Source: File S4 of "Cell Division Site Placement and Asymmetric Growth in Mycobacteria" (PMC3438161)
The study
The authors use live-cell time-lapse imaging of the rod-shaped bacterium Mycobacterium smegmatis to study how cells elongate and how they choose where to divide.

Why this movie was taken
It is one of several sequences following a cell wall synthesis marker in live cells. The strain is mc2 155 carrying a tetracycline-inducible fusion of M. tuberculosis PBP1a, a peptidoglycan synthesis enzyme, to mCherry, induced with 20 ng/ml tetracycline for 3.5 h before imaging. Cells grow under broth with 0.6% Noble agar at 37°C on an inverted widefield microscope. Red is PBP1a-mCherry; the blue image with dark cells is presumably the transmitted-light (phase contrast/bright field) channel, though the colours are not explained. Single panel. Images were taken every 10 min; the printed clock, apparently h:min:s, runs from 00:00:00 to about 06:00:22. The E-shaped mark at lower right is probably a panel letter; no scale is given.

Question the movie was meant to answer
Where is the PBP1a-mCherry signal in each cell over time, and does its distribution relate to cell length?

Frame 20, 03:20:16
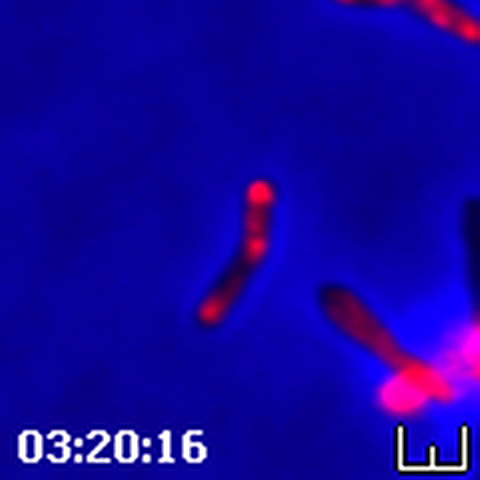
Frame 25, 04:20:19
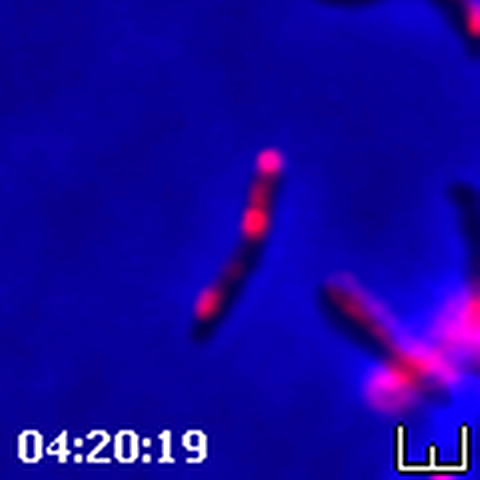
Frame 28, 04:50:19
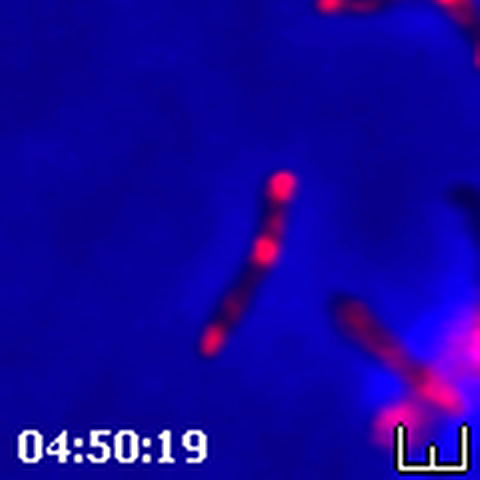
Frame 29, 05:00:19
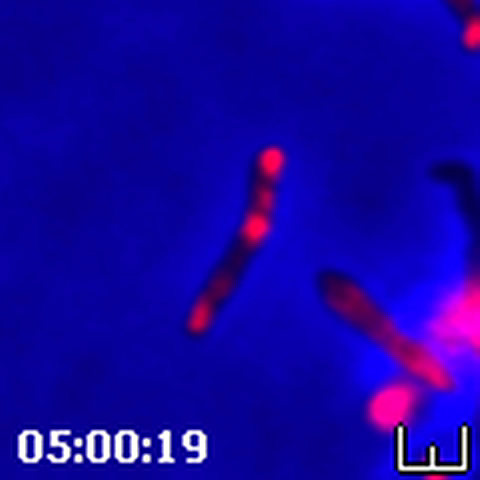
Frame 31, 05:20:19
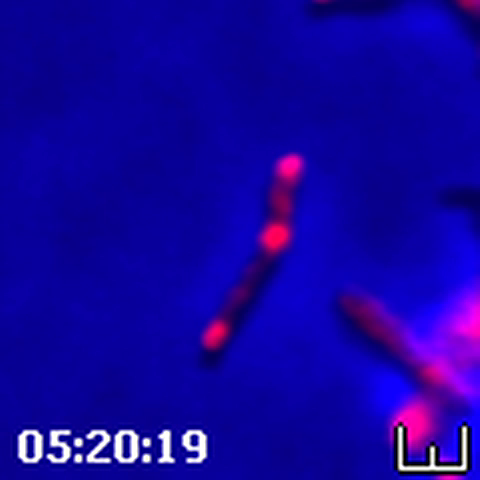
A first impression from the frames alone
The lasting internal PBP1a focus sits on a pre-existing bend, and the cell bulges there late instead of pinching. Seen: the central rod is curved at roughly this place from frame 1. From 03:20:16 PBP1a forms a compact focus at the bend and stays. From 05:30:18 to 06:00:22 the brightest signal lies toward the outer side of the bend, where the outline protrudes, and no pinch is visible. Known: a mycobacterial septum becomes two poles, surface wave troughs are reported to set division sites (PMC5871693), and excess PonA1 induces ectopic poles (PMC4483258). Inference: an inherited wall feature or local curvature may recruit PBP1a, and with excess enzyme the site may become a side-growing pole rather than, or before, a septum.

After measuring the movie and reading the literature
Presumed division site bulges sideways without visible pinching
In three of four filmed mycobacteria making extra PBP1a (a wall-building enzyme), the cell slowly widened where the enzyme had gathered near mid-cell, which fits a division site turning into new growing tips; the old bend at that spot in one cell looks like coincidence.

No septum marker, uninduced movie or later time point exists here, so neither a septum nor an effect of extra enzyme is shown. What follows rests on four central cells and one neighbour, all induced.

Mycobacteria grow from their tips and build a septum near mid-cell, which becomes two new tips. The first reader noticed a lasting PBP1a spot on a bend, and a late bulge there instead of a pinch.

The observation holds. The rod is bent by 22-26 degrees from the first frame, and from 03:20 the stable spot is usually within 12 pixels (0.36 um) of that hinge. From 05:30 the outline at the spot widens from 19-21 to 28 pixels; only the outer edge moves, by about 0.18 um, and phase alone shows it. By section width the excess is modest, passing the cell's own 95th percentile only in the last two frames, and the sharpening kink may contribute. The red signal mostly follows the outline.

The suggestion that the bend attracts the enzyme is not supported. Only 1 of 4 central cells has its focus on a marked bend, and that bend lies near mid-cell, where foci form anyway.

Widening goes with the focus rather than with bending. It occurs at the focus in 3 of 4 central cells, strongly in S1 and weakly in S3, but not in S2. Two strong bends without the main focus, in S1 and S3, keep a steady width. S1, the paper's own division example, shows a sideways step and swelling rather than a symmetrical notch. One bent neighbour in S2 grows a side arm from about 10 to 55 pixels. Joining these into one sequence is inference.

The plainest reading is division. The bulge comes about 130 minutes after the focus, near the paper's 160 minutes to invagination, and sisters often stay hinged or aligned. Against a simple snap, the change takes about an hour.

The bolder reading is delayed separation, with the septum becoming a lateral pole. The nearest known result is the Ami1 mutant, with poles forming at septa; RipA depletion gives septum-adjacent branches, PonA1 overproduction gives extra poles, and PBP1 inhibits RipA-RpfB in vitro. Against it, PBP1-RFP cells were reported normal and this paper reports normal growth.

The paper shows this cell only to 03:20 and does not describe the bulge. I judge it a new case of a known kind.

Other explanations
1. The bend recruits PBP1a (about 7%). For: S4 focus within 0.36 um of a bend present from frame 1; Fig. 2B also has bent induced cells with a central spot at the bend; Wag31 senses curvature. Against: only 1 of 4 cells; a random focus in the central 20% would land within 9 px of this bend roughly 4 times in 10 (my estimate); strong bends in S1 and S3 get no main focus. A weaker second spot does appear near, not on, the S3 bend.
2. True side branch without a septum (about 11%). For: S2 neighbour, 1 cell, whose rounded bend sharpens, swells and branches. Against: it may be two snapped sisters with one new pole growing past the other; unresolved.
3. Optical or measuring artefact (about 5%). For: channel slips; a sharpening kink inflates section width. Against: seen in phase alone over four frames, outer edge only.
4. Swelling from weak wall (about 2%). For: bulbous ends on PBP1 depletion. Against: here the enzyme is in excess and no lysis is seen.

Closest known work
Nearest: PMC5430687 (opened): ami1 deletion, septal DivIVA becomes unstable and ectopic poles form at the septum by time-lapse (165 of 226 branched cells). Differs: mutant, DivIVA marker.
PMC2262848 (opened): RipA depletion; 91% (203/223) of branches start beside septa. Differs: hydrolase depletion, no PBP1a.
PMC4483258 (opened): PonA1 (PBP1a) overproduction gives ectopic poles with PonA1-RFP at their tips. Differs: mostly from one existing pole; misplaced septa not induced.
PMC2912383 (opened): PBP1 inhibits RipA-RpfB in vitro; but PBP1-RFP cells had normal morphology.
PMC4999543 (opened): V-snapping and straight separation with hinges; the ordinary explanation.
PMC5871693 (opened): review; surface wave troughs by AFM, not whole-cell bends.
PMC12338722 (opened): TapA loss leaves unresolved septa; context.
Left as new: only the slow widening at a PBP1a focus in induced cells (3 of 4), beginning before any visible separation in S4.

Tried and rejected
Automatic bend and focus picking was unreliable near poles and with mobile patches, so I used a two-line hinge fit and a 30 px angle window. In S4 the off-focus 'bend' found at 0.12 is a near-pole fit artefact and is not used as a control. The width measure found the bulge in S1 that is obvious by eye. The kymograph failed and was dropped. Axial registration is poorly constrained, so only sideways offsets were used. Red brightness over time was not interpreted (saturation, unknown scaling). My first count called the S3 widening single-frame; the denser series shows it is gradual over frames 25-29.

